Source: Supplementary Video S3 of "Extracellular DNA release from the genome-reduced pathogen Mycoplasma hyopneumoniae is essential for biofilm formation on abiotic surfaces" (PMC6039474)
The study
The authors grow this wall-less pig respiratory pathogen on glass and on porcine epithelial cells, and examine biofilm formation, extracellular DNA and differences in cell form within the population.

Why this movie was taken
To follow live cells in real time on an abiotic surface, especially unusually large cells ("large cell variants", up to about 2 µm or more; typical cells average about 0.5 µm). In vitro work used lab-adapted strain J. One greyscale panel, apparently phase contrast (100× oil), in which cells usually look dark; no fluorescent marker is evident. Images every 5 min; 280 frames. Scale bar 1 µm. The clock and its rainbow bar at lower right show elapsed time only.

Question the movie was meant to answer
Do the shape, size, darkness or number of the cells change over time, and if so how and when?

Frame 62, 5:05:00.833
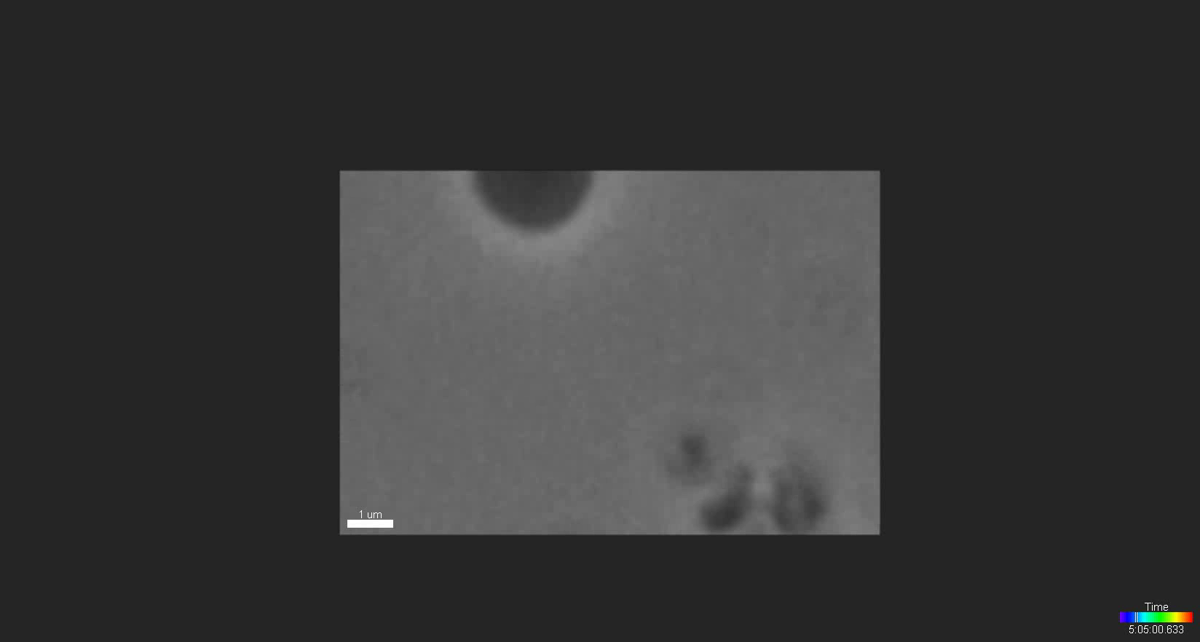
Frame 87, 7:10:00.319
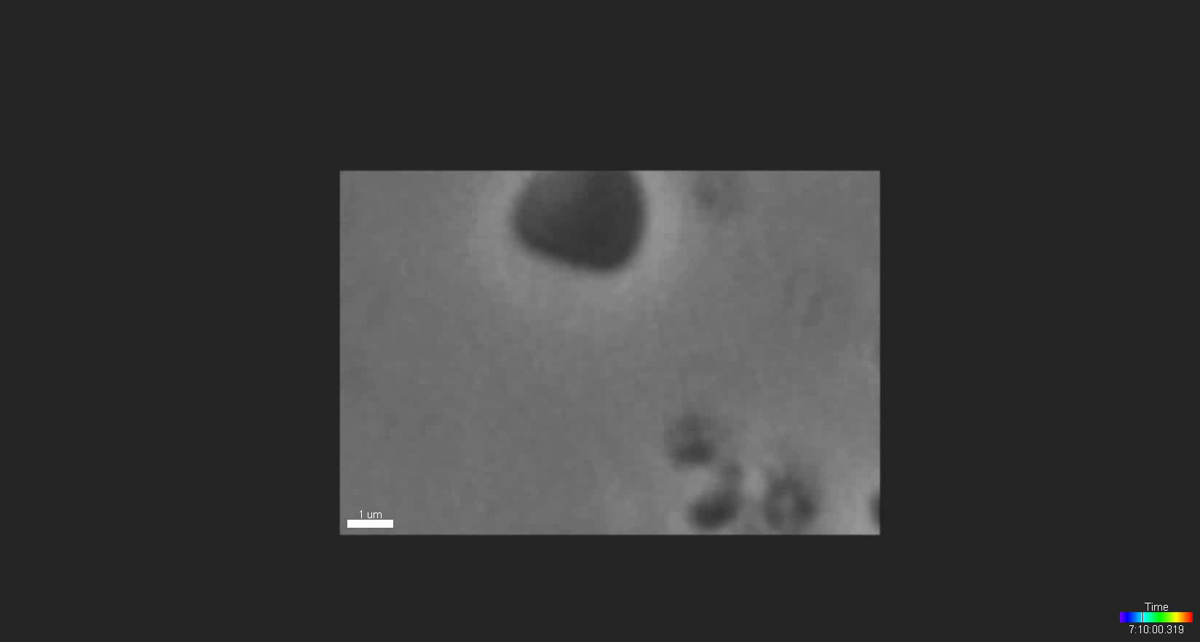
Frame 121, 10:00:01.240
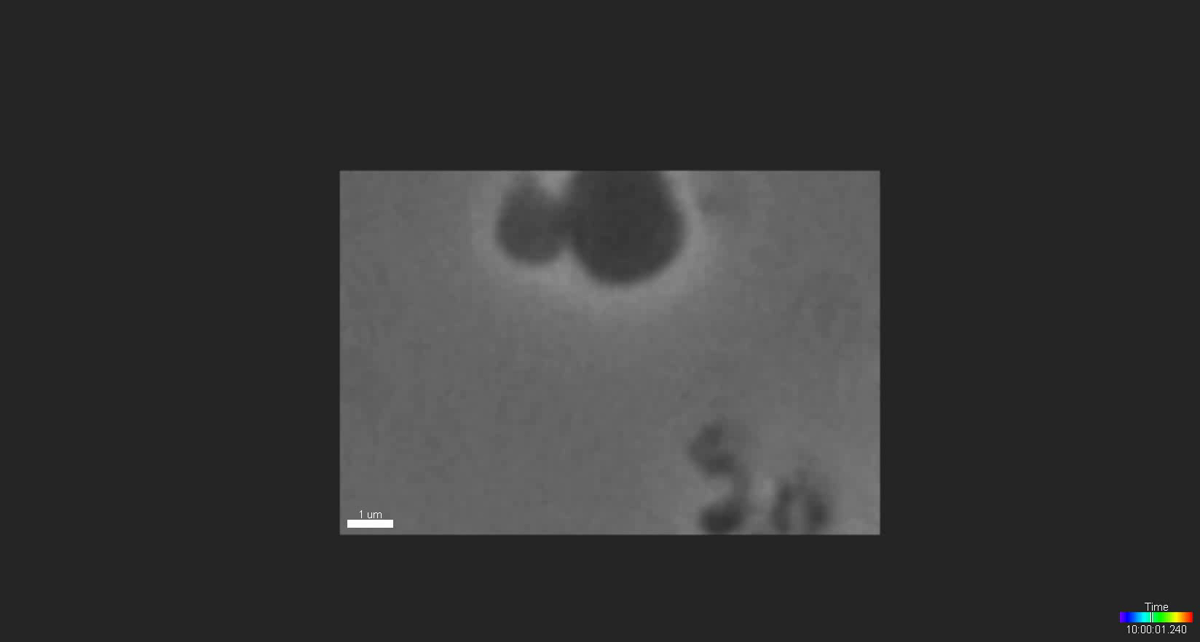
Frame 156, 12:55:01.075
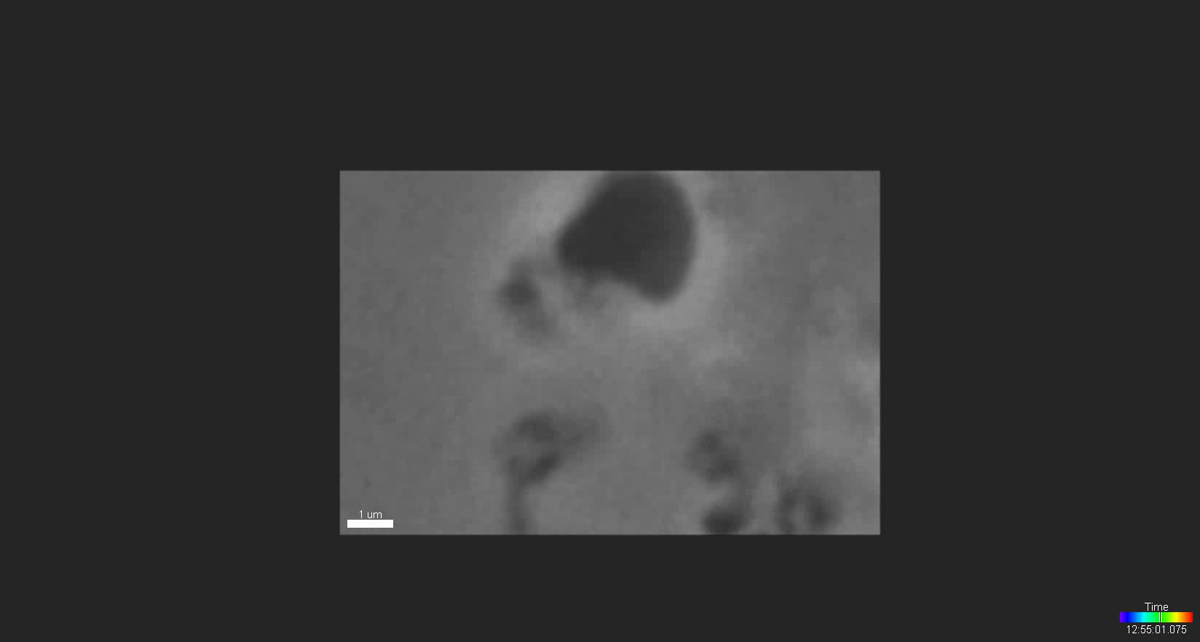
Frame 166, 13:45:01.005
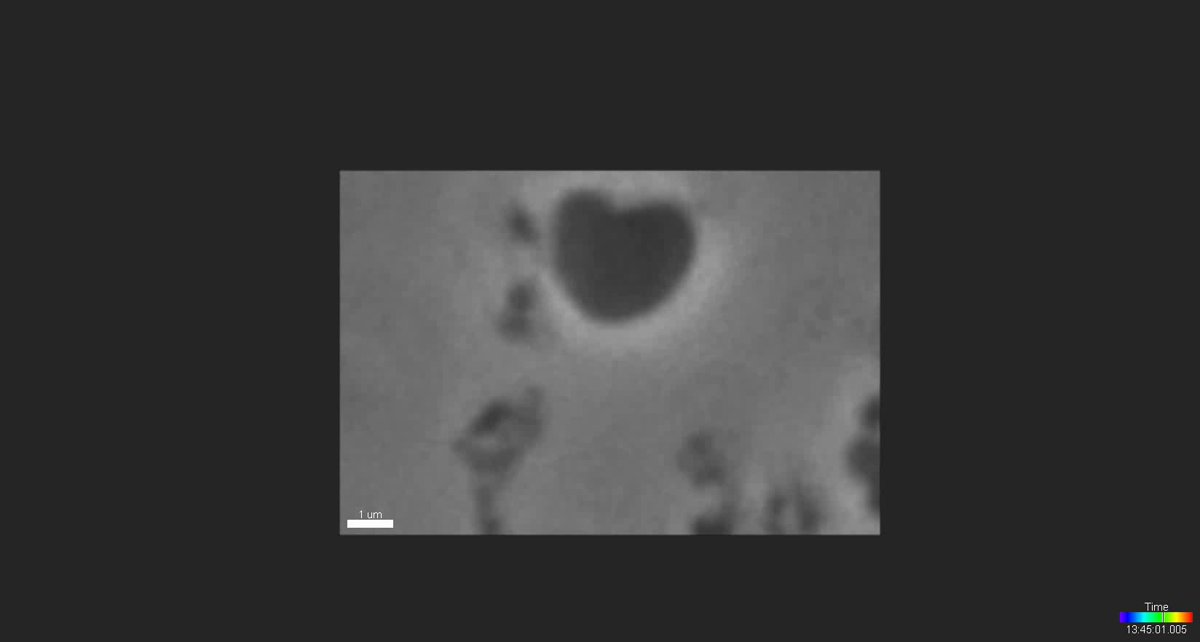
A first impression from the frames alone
A pale lobe pinches off the large cell, then collapses within about 15 min into a dense pair of small bodies. Seen: a notched corner becomes a lobe. At frame 102 it is a rounded body joined by a neck, and it persists as a pale disc about 1.5 µm wide to frame 123. By frame 126 it is a dense dumbbell about 0.7 by 1.5 µm, with roughly unchanged total darkness and no abrupt gain by the large cell. Inference: as a sphere the disc would hold about 1.8 µm3, against about 0.4 µm3 for two 0.7 µm spheres. The lobe therefore either expelled most of its water or was a sheet only about 0.2 µm thick that contracted or turned on edge. Established: wall-less L-forms can proliferate by lobing and fragmentation without ordinary fission machinery. This two-step route to ordinary-sized bodies could be reproduction or shedding.

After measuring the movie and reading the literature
Pale bud of a giant mycoplasma becomes beads
In one event in one cell, a bud pinched from a giant wall-less bacterium slowly paled into a disc, then within about 15 minutes became a narrow dark two-bead body of about the same total darkness, which later lengthened and separated into smaller beads.

The observation holds for one event in one cell; its cause is untested. Deciding it needs height, membrane and DNA measurements that this single-plane movie lacks.

A notch cuts a lobe from the large Mycoplasma hyopneumoniae cell between frames 87 and 101. At 102 it is a round body on a neck, and it stays a pale disc until 123. Over the next three frames it narrows, becomes two-lobed and ends as a dense dumbbell. The intermediates are visible, so a swap is unlikely, and a fixed cluster nearby keeps its contrast and sharpness, so focus is too.

The lobe's area rises from 1.35 to about 1.8 um2 and drops to about 1.3 um2 after the change, while its darkness per area does the opposite. Integrated darkness is 0.41-0.48 before and 0.38-0.48 after. The measure falls sharply when an S2 cell turns into a ghost, so the lobe did not empty. It is imperfect: it dipped to about 0.3 at 136-139 and rose 27% when an S1 cell merely rounded and split.

The reader's interpretation is partly right. The lobe was dense before it was pale, so the 'collapse' returns it to an earlier darkness. Constant darkness cannot separate water loss from a flat body retracting or turning. At 126-128 the pair is 1.69-1.82 um long, no longer than disc plus neck at 123 (1.84 um), and it looks shorter at 130-132, so turning may explain part of the collapse. An unchanged disc fails later: 4 of 4 frames at 142-150 give 1.93-2.11 um, followed by two blobs on a thread at 152 and about three beads by 158-160. I favour a flattened lobe retracting and later separating (about 55%), over turning (25%) and major water loss (15%).

The fast change occurs in 0 of 2 other movies. In S1 a large cell splits and one product becomes two blobs, slowly. In S2 a pale neighbour appears to merge with the large cell.

The paper already reports that large variants divide and bud bodies of about 500 nm, of unknown ability to replicate, and notes membrane deformation in this video. Figs 5 and 6 do not show this sequence; the Fig. S4 image was not viewed. Similar deformation and scission are known in L-forms (PMC4244569) and wall-less protocells (PMC10963365). What is left as new is one pale-disc stage and its rapid change, without evidence on genome or viability.

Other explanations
1. A flat disc turning on edge at 124-126, and lengthening only later: about 25%. For: long axis at 126-128 is within the range of the disc plus neck, darkness is conserved, and the body changes apparent length as if tumbling. Against: a waist appears by 125-126, and an unchanged disc cannot give the 1.93-2.11 um seen in 4 of 4 frames at 142-150. An unchanged rigid disc is excluded for 142-150, not for the collapse itself.

2. Sphere expelling most of its water (roughly 1.6-1.8 um3 to 0.5 um3, geometry inferred): about 15%. For: constant darkness with falling area. Against: it also needs roughly 40% less visible membrane (inference). The large cell does not shrink in view at the same time, weak because it is cut by the edge. Not excluded.

3. Separate arrival while the lobe leaves: under 3%. Frames 123-126 look continuous.

4. Focus or illumination artefact: under 2%. Reference cluster steady at 123-130.

5. Ghosting of the lobe: under 1%. The S2 ghost lost darkness; the lobe did not.

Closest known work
Nearest opened: PMC6039474 (source; passages). Same cells, same budding and division of LCVs into about 500 nm bodies. Left as new: only the pale-disc stage and its roughly 15 min change to a dense pair, in 1 event.

PMC4244569 (opened at passages): L-forms proliferate by repeated shape deformation, blebbing and tubulation, then scission, independent of FtsZ and dependent on membrane synthesis. Same kind of behaviour, other bacteria, with proliferation shown.

PMC10963365 (opened at passages): wall-less Gram-positive protocells go from sphere to ovoid to tethered dumbbell, and filaments become strings of beads; explained by excess membrane. Close in shape sequence; no pale-disc stage in the passages read.

PMC12550850 (not opened, abstract): weakly adhered lipid vesicles deflate to flattened discs; a lead only.

PMC8475190 (not opened, abstract): the M. genitalium division gene cluster is non-essential in vitro; a lead only.

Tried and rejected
A first threshold segmentation merged lobe and large cell through the neck; a two-seed watershed replaced it. Frames 94-98, 137 and 151 are cut or mis-split and were not used. Integrated darkness cannot separate swelling, flattening or turning, and is shape-sensitive (S1 +27% at 29-30; lobe dip at 136-139). Radial profiles did not prove a flat disc. Loss of material from the large cell at pinch-off is unmeasurable because the frame cuts it. Length at 126-128 was rejected as evidence against a turning disc, because disc plus neck at 123 is as long. S1 shows no pale-to-dense jump: after the split at 30, one product becomes two blobs by about 42-48 while whole-group mean darkness goes 0.39 to about 0.35. Two S1 scripts failed first.

